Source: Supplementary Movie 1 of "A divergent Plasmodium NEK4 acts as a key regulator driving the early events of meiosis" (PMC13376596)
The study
The authors work with the rodent malaria parasite Plasmodium berghei. After fertilisation the round zygote begins meiosis and over about a day changes into an elongated, motile ookinete. They tag the protein kinase NEK4 to see where it is during this period, and study parasites lacking the nek4 gene.

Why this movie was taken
It is part of the basic description of where NEK4 is in living cells. It shows a zygote at 5 h after gametocyte activation, from a line in which NEK4 carries a GFP tag at its own gene locus; nek4 is not deleted. Green is NEK4-GFP; blue is Hoechst, which stains DNA and so marks the nucleus. Single panel, live fluorescence microscopy. The printed clock (min:s) counts from the start of the observation, 00:00 to 03:40 over 23 frames, so about 10 s per frame. Playback is 20 times real speed. Scale bar 2 µm.

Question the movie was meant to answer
How is the NEK4-GFP signal distributed in the zygote at this stage, and does that distribution stay the same or change over a few minutes?

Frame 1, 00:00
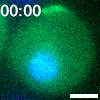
This is a fertilised *Plasmodium berghei* female gamete, a round zygote about 6 µm across. In this parasite, the zygote nucleus is known to duplicate its DNA to roughly four genome copies within hours of fertilisation and to enter meiosis without a cell division. Meanwhile the cell builds an apical end, where a membrane skeleton and microtubules assemble and from which the ookinete grows out. NEK4 belongs to a kinase family that often acts in cell-cycle control and at microtubule-organising centres, and earlier knockout work showed that zygotes need it for differentiation and meiosis [PMC11414920]. Here NEK4 is tagged at its own locus, so the movie asks where the kinase resides and whether it relocates within minutes.

At this moment NEK4-GFP is spread through the cytoplasm and concentrated in two places: a crescent about 2 µm wide at one edge of the cell, and the nucleus. The crescent is probably the nascent apical pole, since the apical membrane proteins ISP1 and ISP3 form a similar peripheral crescent before the protrusion emerges [PMC3828762]; no apical marker confirms it here, and the cell has no obvious protrusion yet. The single, compact Hoechst-stained nucleus lies off-centre, well away from the crescent. GFP over it is clearly brighter than over the surrounding cytoplasm, and almost as bright as the crescent. This suggests a nuclear or perinuclear pool, slightly uneven but with no clear focus; one focal plane cannot separate kinase inside the nucleus from kinase above or below it. One frame cannot show whether any pool is stable.

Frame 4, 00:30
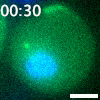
NEK4 now also appears in small foci near the nucleus, in addition to the nuclear and cytoplasmic pools and the crescent. By about 20 s two spots have appeared on the crescent-facing side, one at the Hoechst edge and one farther out; by 00:30 only the outer one is clear, roughly 0.3 µm across and 0.7 µm from the stained DNA. New synthesis could not build a focus in ten seconds, so existing kinase has either clustered there or a NEK4-bearing structure has moved into the focal plane.

A microtubule-organising centre or microtubule-associated site is a reasonable guess, since *Plasmodium* organising centres sit in the nuclear envelope, which may extend beyond the DNA stain. A vesicle or protein cluster is also possible without a tubulin marker. The crescent keeps its place, showing a maintained cortical pool; it dims slightly, and the cytoplasm dims with it, so this may be only focus. The nucleus stays single and compact.

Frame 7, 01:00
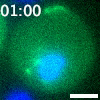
The zygote is moving its nucleus while NEK4 foci shift around it. The Hoechst-stained nucleus slides about 0.7 µm toward mid-cell in 30 s and changes from rounded to more angular. The crescent stays put, so the cell itself has not drifted. The outer NEK4 focus moves back and forth along the nuclear flank, with two steps of about 0.7–0.9 µm and then one of about 1.7 µm, each within 10 s, ending well away from the crescent-facing side. It stays about 0.6–1.0 µm outside the DNA. If it is one structure, diffusion in a tethered state or motor-driven movement could explain this; separate foci passing through focus could too.

A second, more diffuse spot reappears at the DNA edge at 00:40 and 01:00, about 1 µm from the outer one, perhaps marking a nuclear-envelope organising centre linked by microtubules. In fission yeast meiosis, microtubules and dynein drag the nucleus from such a site [PMC4831013, PMC1885245]; a similar mechanism here is only a guess. The crescent keeps the same width and the same brightness relative to the cytoplasm, a steady cortical pool.

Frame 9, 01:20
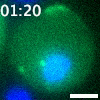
The two NEK4 foci now behave as separate pools, one staying with the nucleus and one ranging through the cytoplasm. The inner focus stays at the DNA edge as the nucleus slides another 0.35 µm or so away from the outer focus. By 01:20 it has sharpened into a compact spot, through clustering or better focus. This supports a nuclear-envelope site, plausibly the organising centre, though no tubulin or centrosomal marker confirms it.

The outer focus jumps about 1.3 µm to near the cell edge by 01:10, almost 2 µm from the DNA, then returns about 0.9 µm by 01:20, if it is the same structure. It now lies about 1.5 µm from the DNA, so it holds no fixed spacing and a site on the main nuclear surface looks unlikely. A thin nuclear extension is not excluded: electron microscopy of developing ookinetes found straight nuclear tails, 0.5 µm to several microns long, and one examined closely held a single microtubule [PMC12822446]. Its reversals fit a particle diffusing or riding microtubules. Since the nucleus moves away from it, a simple pull toward that focus is not supported. The crescent persists, so cortical NEK4 remains the steadier pool.

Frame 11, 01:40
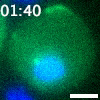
The zygote's nucleus has reversed direction and carries its NEK4 focus with it. The Hoechst-stained DNA moves about 0.5 µm back toward the side where the outer focus lay, while the inner focus moves about 0.5 µm with it and stays on the DNA edge. The crescent holds its position, so whole-cell drift does not explain this. The shared movement in both directions strengthens the case for a nuclear-envelope attachment, plausibly at the organising centre.

The reversal argues against simple progressive centring. The focus now sits on the leading side, whereas it trailed before, so microtubules alternately pulling and pushing at this site could drive the nucleus; passive cytoplasmic jostling is also possible. The focus ends slightly closer to the crescent-facing side, through a small nuclear rotation or sliding along the rim, and looks a little more diffuse, perhaps from defocus.

The outer focus is no longer distinguishable by 01:30, having dispersed or left the focal plane. A faint, compact spot near the cell edge at 01:40, about 2.4 µm from where it was last seen, cannot be identified as the same structure.

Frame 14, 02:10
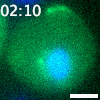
The zygote's nucleus reverses again, sliding about 0.7 µm toward mid-cell and gathering speed, while the NEK4-bearing foci come and go around it. The steady crescent rules out whole-cell drift. The Hoechst outline stays mildly oval, reaching about 1.9 by 2.3 µm, but its long axis swings by roughly 90° in 30 s, from crosswise to pointing toward the crescent side. Cytoskeletal force could rotate, tumble or stretch the nucleus this way; no division is seen.

The inner focus is lost by 01:50. At 02:10 a spot with a faint tail appears on the same flank, trailing the moving nucleus, about 0.2–0.5 µm from the DNA. It could be the same site in an envelope extending beyond the chromatin, perhaps pulled out on microtubules. However, a compact focus at the cell edge, seen only at 02:00, could instead have jumped about 2 µm inward, so this spot alone does not show nuclear attachment.

NEK4 thus keeps steady cortical, nuclear and diffuse cytoplasmic pools, while its foci appear and vanish within 10 s, by movement, dispersal or loss from focus.

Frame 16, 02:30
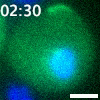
The zygote's NEK4 focus leaves the nuclear flank and a focus now stands on the crescent-facing edge of the nucleus instead. By 02:20 the tailed spot is gone, and a spot about 0.55 µm wide lies over the crescent-facing rim of the DNA, about 1.1 µm from where the flank spot was; at 02:30 it is a little broader but still there, having stayed with the nucleus. The site may have moved around the nuclear surface, the nucleus may have tumbled, or one focus may have left the focal plane as another entered. The nucleus as a whole stays brighter than the cytoplasm, so the focus sits within a larger NEK4 pool; a site inside the nucleus cannot be separated from one above or below it.

The nucleus broadens by only about 0.1 µm with little displacement, then shifts about 0.3 µm away from the flank that held the spot. During that last step a Hoechst-stained neighbour without obvious NEK4 comes close on the same side, so passive jostling could contribute here. The earlier, larger nuclear reversals still favour internal forces. The crescent stays where it was, less than 0.1 µm away, and remains cortical.

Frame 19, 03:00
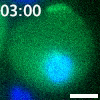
The zygote holds its NEK4 focus on the nuclear edge, then moves the nucleus in one quick step and the focus fades with it. At 02:40 the spot is about 0.4 µm wide on the crescent-facing shoulder of the Hoechst-stained DNA, and at 02:50 it is broader but still distinct at the same place on the nucleus. Its persistence while the nucleus is nearly still gives a nuclear-envelope site, perhaps the organising centre, some support, though this remains unproven.

The nucleus barely moves until 02:50, then shifts about 0.5 µm by 03:00, away from the crescent and back toward the flank that held the tailed spot. It becomes slightly rounder. In the same 10 s the focus gives way to broad signal over the crescent-facing part of the DNA; a nucleus that turned or changed depth as it moved would carry the site out of focus, although local dispersal is possible. The neighbour came closest at 02:40 without displacing the nucleus, which weakens my jostling suggestion. Intermittent cytoskeletal force is a plausible cause. The crescent shifts only about 0.1 µm, keeping its cortical NEK4.

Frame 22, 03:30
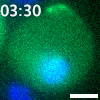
The zygote keeps at least two NEK4 structures besides its cortical and nuclear pools. At 03:10 a focus sharpens again on the crescent-facing edge of the DNA while a diffuse patch lies separately near the cell edge. At 03:20 the nuclear focus is broader but still present, and a compact cytoplasmic focus sits about 1.6 µm from the DNA. If that focus is the 03:10 patch, it moved about 1 µm in 10 s; by 03:30 it is gone. The return of the nuclear focus to the same side favours a nuclear-envelope site, separate from the cytoplasmic focus.

The nucleus holds still until 03:20, then steps about 0.5 µm toward the side that held the cytoplasmic focus. The nuclear focus blurs into broad signal in the same 10 s, as it did in the step at 03:00, which fits a site turning or shifting out of focus as the nucleus moves. Intermittent pulling is plausible, though earlier moves went away from such a focus.

The crescent keeps its position but gains a compact bright spot at one end. Local clustering or better focus is likelier than the cytoplasmic focus arriving, which would require about 4.7 µm in 10 s.

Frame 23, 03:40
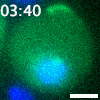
The zygote ends the movie with its cortical NEK4 in place and a nuclear-edge focus sharpening once more. Within the broad signal seen at 03:30, NEK4-GFP resolves into a patch about 0.5 µm wide on the crescent-facing rim of the Hoechst-stained DNA. It now lies on the opposite shoulder from the one it held at 02:40, roughly 1 µm farther round the rim: the nucleus has slid or turned beneath a site that itself moved less, or these are different foci. The nucleus slides only about 0.2 µm, away from that shoulder, so the focus does not lead this move. Repeated appearance on the crescent-facing rim supports a nuclear-envelope site, perhaps the organising centre, but a tubulin or centrosomal marker would be needed to show it. No separate cytoplasmic focus is visible.

The bright spot at the crescent's end spreads back into a continuous arc, so it was a brief clustering or focus change, not lasting recruitment.

Over 3 min 40 s, then, NEK4 keeps a stable cortical crescent, plausibly the future apical end, a steady enrichment over the nucleus and a diffuse cytoplasmic pool, while its foci change within 10 s, partly through focus. The single nucleus moves intermittently, in both directions, without dividing; whether NEK4 contributes to that movement cannot be judged here.

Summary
The zygote holds NEK4 in several pools while its nucleus moves without dividing. A cortical crescent, about 2 µm wide and plausibly the future apical pole, persists from 00:00 to 03:40, as do a clear enrichment over the nucleus and a fainter diffuse cytoplasmic pool. Foci are far less steady. By 00:20 two appear near the nucleus. An outer one ranges through the cytoplasm until about 01:20, and similar cytoplasmic foci show at 02:00 and 03:20. An inner one follows the nuclear edge through a reversal at 01:40. A tailed spot lies beside the nucleus at 02:10; from 02:20 to 02:50 a focus sits on the crescent-facing nuclear edge instead, fades when the nucleus steps at 03:00, and is seen there again at 03:10–03:20 and 03:40.

The nucleus slides toward mid-cell until 01:20, has reversed by 01:40, reverses again by 02:10 as its long axis swings round, and steps back by 03:00 and again after 03:20. The crescent shifts far less, so whole-cell drift does not explain this. One model is that microtubules pull on a nuclear-envelope organising centre carrying NEK4, but the movie shows neither microtubules nor that centre.

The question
NEK4-GFP is distributed as a nuclear (or perinuclear) pool, a diffuse cytoplasmic pool, one cortical crescent, and small foci at the nuclear edge and in the cytoplasm. The crescent and the two broad pools stay essentially the same, the nuclear one travelling with the nucleus; the foci change position and sharpness within 10 s. The movie answers this partly. Persistence of the crescent is clear in 00:00, 01:00, 02:10, 03:00 and 03:40. The changing foci show in the same frames: 00:00 (no clear focus), 01:00 (two), 02:10 (one, tailed), 03:00 (only broad signal at the nucleus) and 03:40 (a nuclear-edge patch). With a single focal plane, real relocation cannot be separated from movement through focus, and foci cannot be reliably tracked between frames. Only one zygote is shown, and the structures carrying NEK4 are unidentified.

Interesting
First, the nucleus moves back and forth and turns, for example between 01:00, 02:10 and 03:40. This could resemble fission yeast horsetail movement, in which microtubules drag the nucleus and help homologous chromosomes align [PMC4831013]. The study's companion movies give partial support: in two zygotes each at 4 h, NEK4-GFP nuclei covered about 2.3–2.6 µm in 90 s and nek4-knockout nuclei about 1.0–1.1 µm, part of which may be cell drift; at 2 h, the microtubule-tip protein EB1 forms a focus at or ahead of the pointed end of an elongated nucleus. I am confident of the movement, and moderately that it needs NEK4 directly or indirectly, but not of its purpose. Microtubule or dynein inhibition, imaged in 3D, would test the cause.

Second, foci recur on the crescent-facing nuclear edge (02:20–02:50, 03:10–03:20, 03:40), perhaps marking an organising centre oriented toward the cortical pole. My confidence is moderate for recurrence and low for identity, since earlier foci lay on the flank and the site shifts about 1 µm round the rim between 02:40 and 03:40. Fast 3D imaging with tubulin and centrin or another organising-centre marker would test it.

Third, the crescent lasts while foci change, suggesting that NEK4 is anchored at the cortex, or exchanges there at steady state. I am confident it persists, and moderately that it is apical, because ISP1 and ISP3 form such a crescent before the apical protrusion appears [PMC3828762]. Photobleaching would measure exchange; an apical marker, and following the cell to protrusion, would test its identity.

